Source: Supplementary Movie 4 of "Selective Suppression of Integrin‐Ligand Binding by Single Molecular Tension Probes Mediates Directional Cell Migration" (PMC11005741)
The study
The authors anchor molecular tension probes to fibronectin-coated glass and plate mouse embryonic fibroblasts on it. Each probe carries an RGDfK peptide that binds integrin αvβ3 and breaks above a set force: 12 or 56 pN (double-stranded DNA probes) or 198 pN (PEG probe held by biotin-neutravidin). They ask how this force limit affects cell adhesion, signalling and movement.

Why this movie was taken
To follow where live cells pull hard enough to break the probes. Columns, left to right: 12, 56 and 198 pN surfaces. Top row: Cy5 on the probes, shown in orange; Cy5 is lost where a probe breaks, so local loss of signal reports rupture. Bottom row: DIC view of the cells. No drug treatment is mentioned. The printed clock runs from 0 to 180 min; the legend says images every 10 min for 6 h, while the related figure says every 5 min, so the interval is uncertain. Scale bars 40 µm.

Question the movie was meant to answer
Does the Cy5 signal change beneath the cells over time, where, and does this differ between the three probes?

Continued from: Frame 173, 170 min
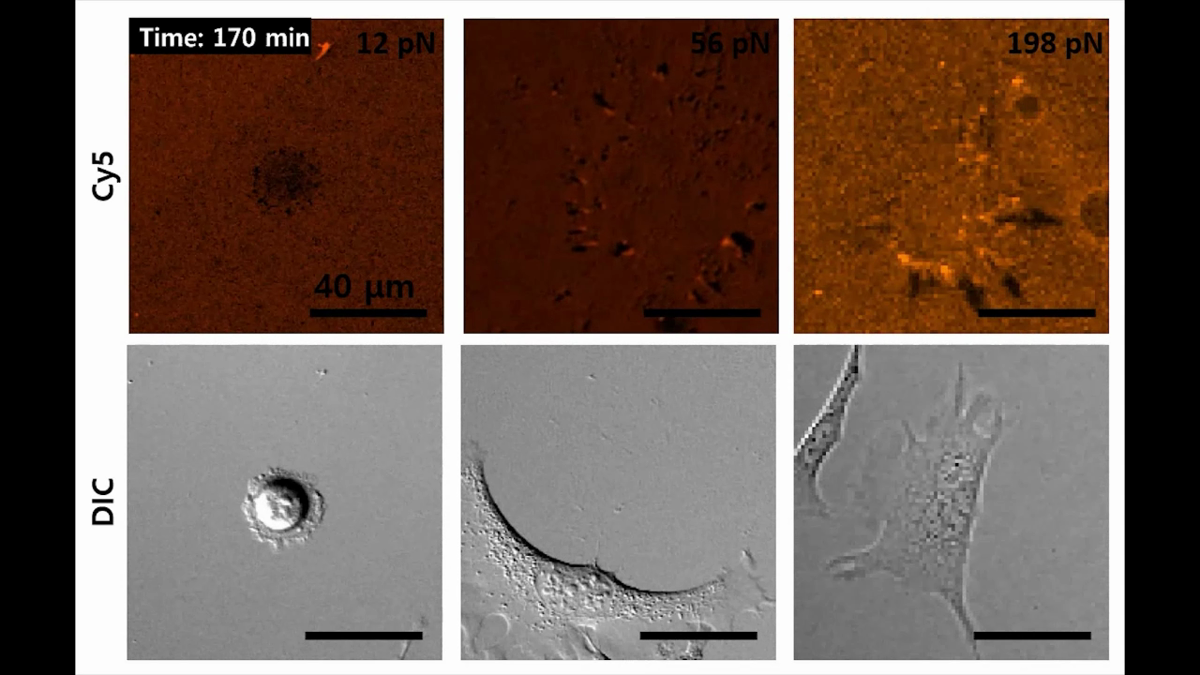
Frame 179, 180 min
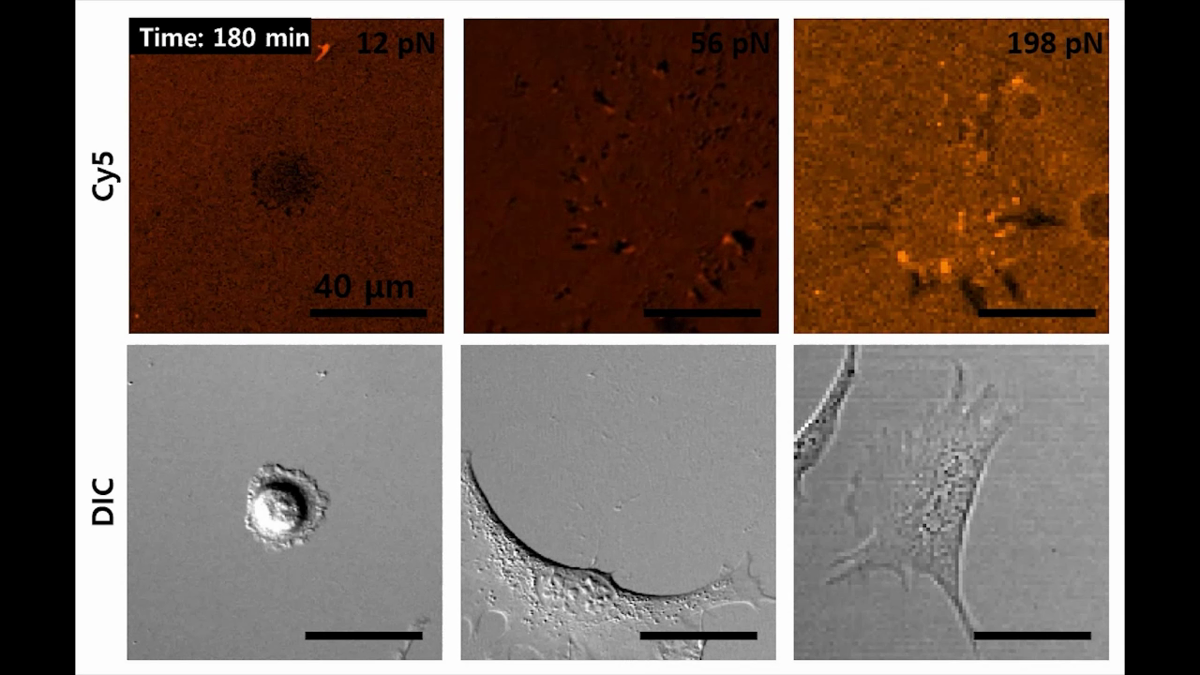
The 56 pN fibroblast slides slightly farther off, leaving its Cy5-poor marks in place. The bulge between the two rear arcs rounds but persists over the nucleus, with a thin fibre still trailing nearby. The rear is therefore probably shaped by the nucleus pressing on a contractile edge, perhaps with some lingering attachment, rather than having come fully free.

The 198 pN cell becomes more tensed, its long flank bowing inward between an extended upper tip and the tail. By 180 min a thin, faintly fibrous sheet fans toward its neighbour, probably actin-rich protrusion opposite the contracting flank, though changed DIC contrast may exaggerate it. The large Cy5-poor patches persist, while bright Cy5 near the lower margin breaks into compact spots, perhaps probe material clustered by actin flow or taken up by the cell.

The 12 pN cell spreads a wider ruffled rim that now extends beyond its disc, while the disc keeps its size at about half loss. Spreading thus resumes even where probes have failed, probably through fibronectin. Over three hours, these few cells show steadily deepening loss across the original contact at 12 pN, discrete marks and a trail at 56 pN, and later loss near tensed arms at 198 pN.

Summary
Fibroblasts grip fibronectin and RGDfK probes through integrins, and actin flow and myosin II load those bonds until some break, erasing Cy5. The 12 pN cell stays compact with a restless rim until about 150 min. A Cy5-poor disc beneath it deepens throughout, from about 9% loss at 45 min to about half by 170-180 min, so its probes probably fail before adhesions mature. Its rim then spreads beyond the disc. The 56 pN cell spreads a broad lamella by 25 min, with sparse losses near its margin. It becomes contractile from about 60 min, and deep marks form at its adhesions by 95 min. It then polarises and releases its rear (110-180 min), leaving marks on vacated glass. Its round neighbour probably divides at 80-90 min. The lower 198 pN cell spreads, then draws into a star between anchored tips (45-75 min). Cy5-poor patches emerge near its arms from about 70 min and enlarge by 150 min, and the cell ends elongated and tensed. Fibronectin may keep cells attached where probes are lost. With so few cells, differences in spreading could also reflect landing time or cell health.

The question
Yes, Cy5 changes beneath cells on all three surfaces, in different patterns. At 12 pN, loss fills the original contact area and deepens (45-180 min), with darker spots at its rim from about 95 min. At 56 pN, it forms discrete peripheral marks, clear at 95 min and persisting on cell-free glass at 150-180 min. At 198 pN, it is absent at 45 min, first stands out at 70-75 min and is distinct near the arms from 95 min, while the upper cell leaves no clear trail. Similar DNA tethers in CHO cells also broke evenly beneath the cell at 12 pN, but at the periphery and then as focal-adhesion streaks at 54 pN [PMC5109487]. The movie answers partly: the location is clear, but one or two cells per probe cannot establish a general difference. All fields also fade on cell-free glass, the two DNA fields most, through bleaching or perhaps nucleases, which degrade DNA probes in serum [PMC11610648]; only local contrast is informative. The steady deepening under a nearly fixed 12 pN cell argues against a static optical shadow, but the glass is never uncovered. The 198 pN images are coarse, and Cy5 loss could include coating removal.

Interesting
First, bright Cy5 borders many 56 and 198 pN losses on the side toward the cell centre. Cells may drag probe-bearing fibronectin inward or take it up. The pattern is clear, its cause uncertain. Labelling fibronectin separately and blocking endocytosis would separate rupture, coating removal and uptake.

Second, the 12 pN cell stays attached and unpolarised above its Cy5-poor disc for over two hours. In the study's migration movie another untreated 12 pN cell also stays in place for six hours, while a cell on probe-free fibronectin spreads and travels. Fibronectin alone can therefore support movement, so failing probes may divert or weaken the fibronectin bonds rather than merely add nothing. I am moderately sure of the behaviour, but not the cause. Varying probe density, blocking α5β1, imaging paxillin and scoring many cells would test it; washing cells off would check the disc.

Third, the 56 pN cell marks the glass unevenly as it retracts from about 110 min. Two new marks form beneath rear tips at 140-145 min, just as a neighbouring arm gives way, whereas the smooth edge between tips leaves few. Load may pass from a failing anchor to the next, while the edge between them needs few ruptures to slide forward. This is tentative; imaging integrin and talin while inhibiting calpain or myosin II would help.

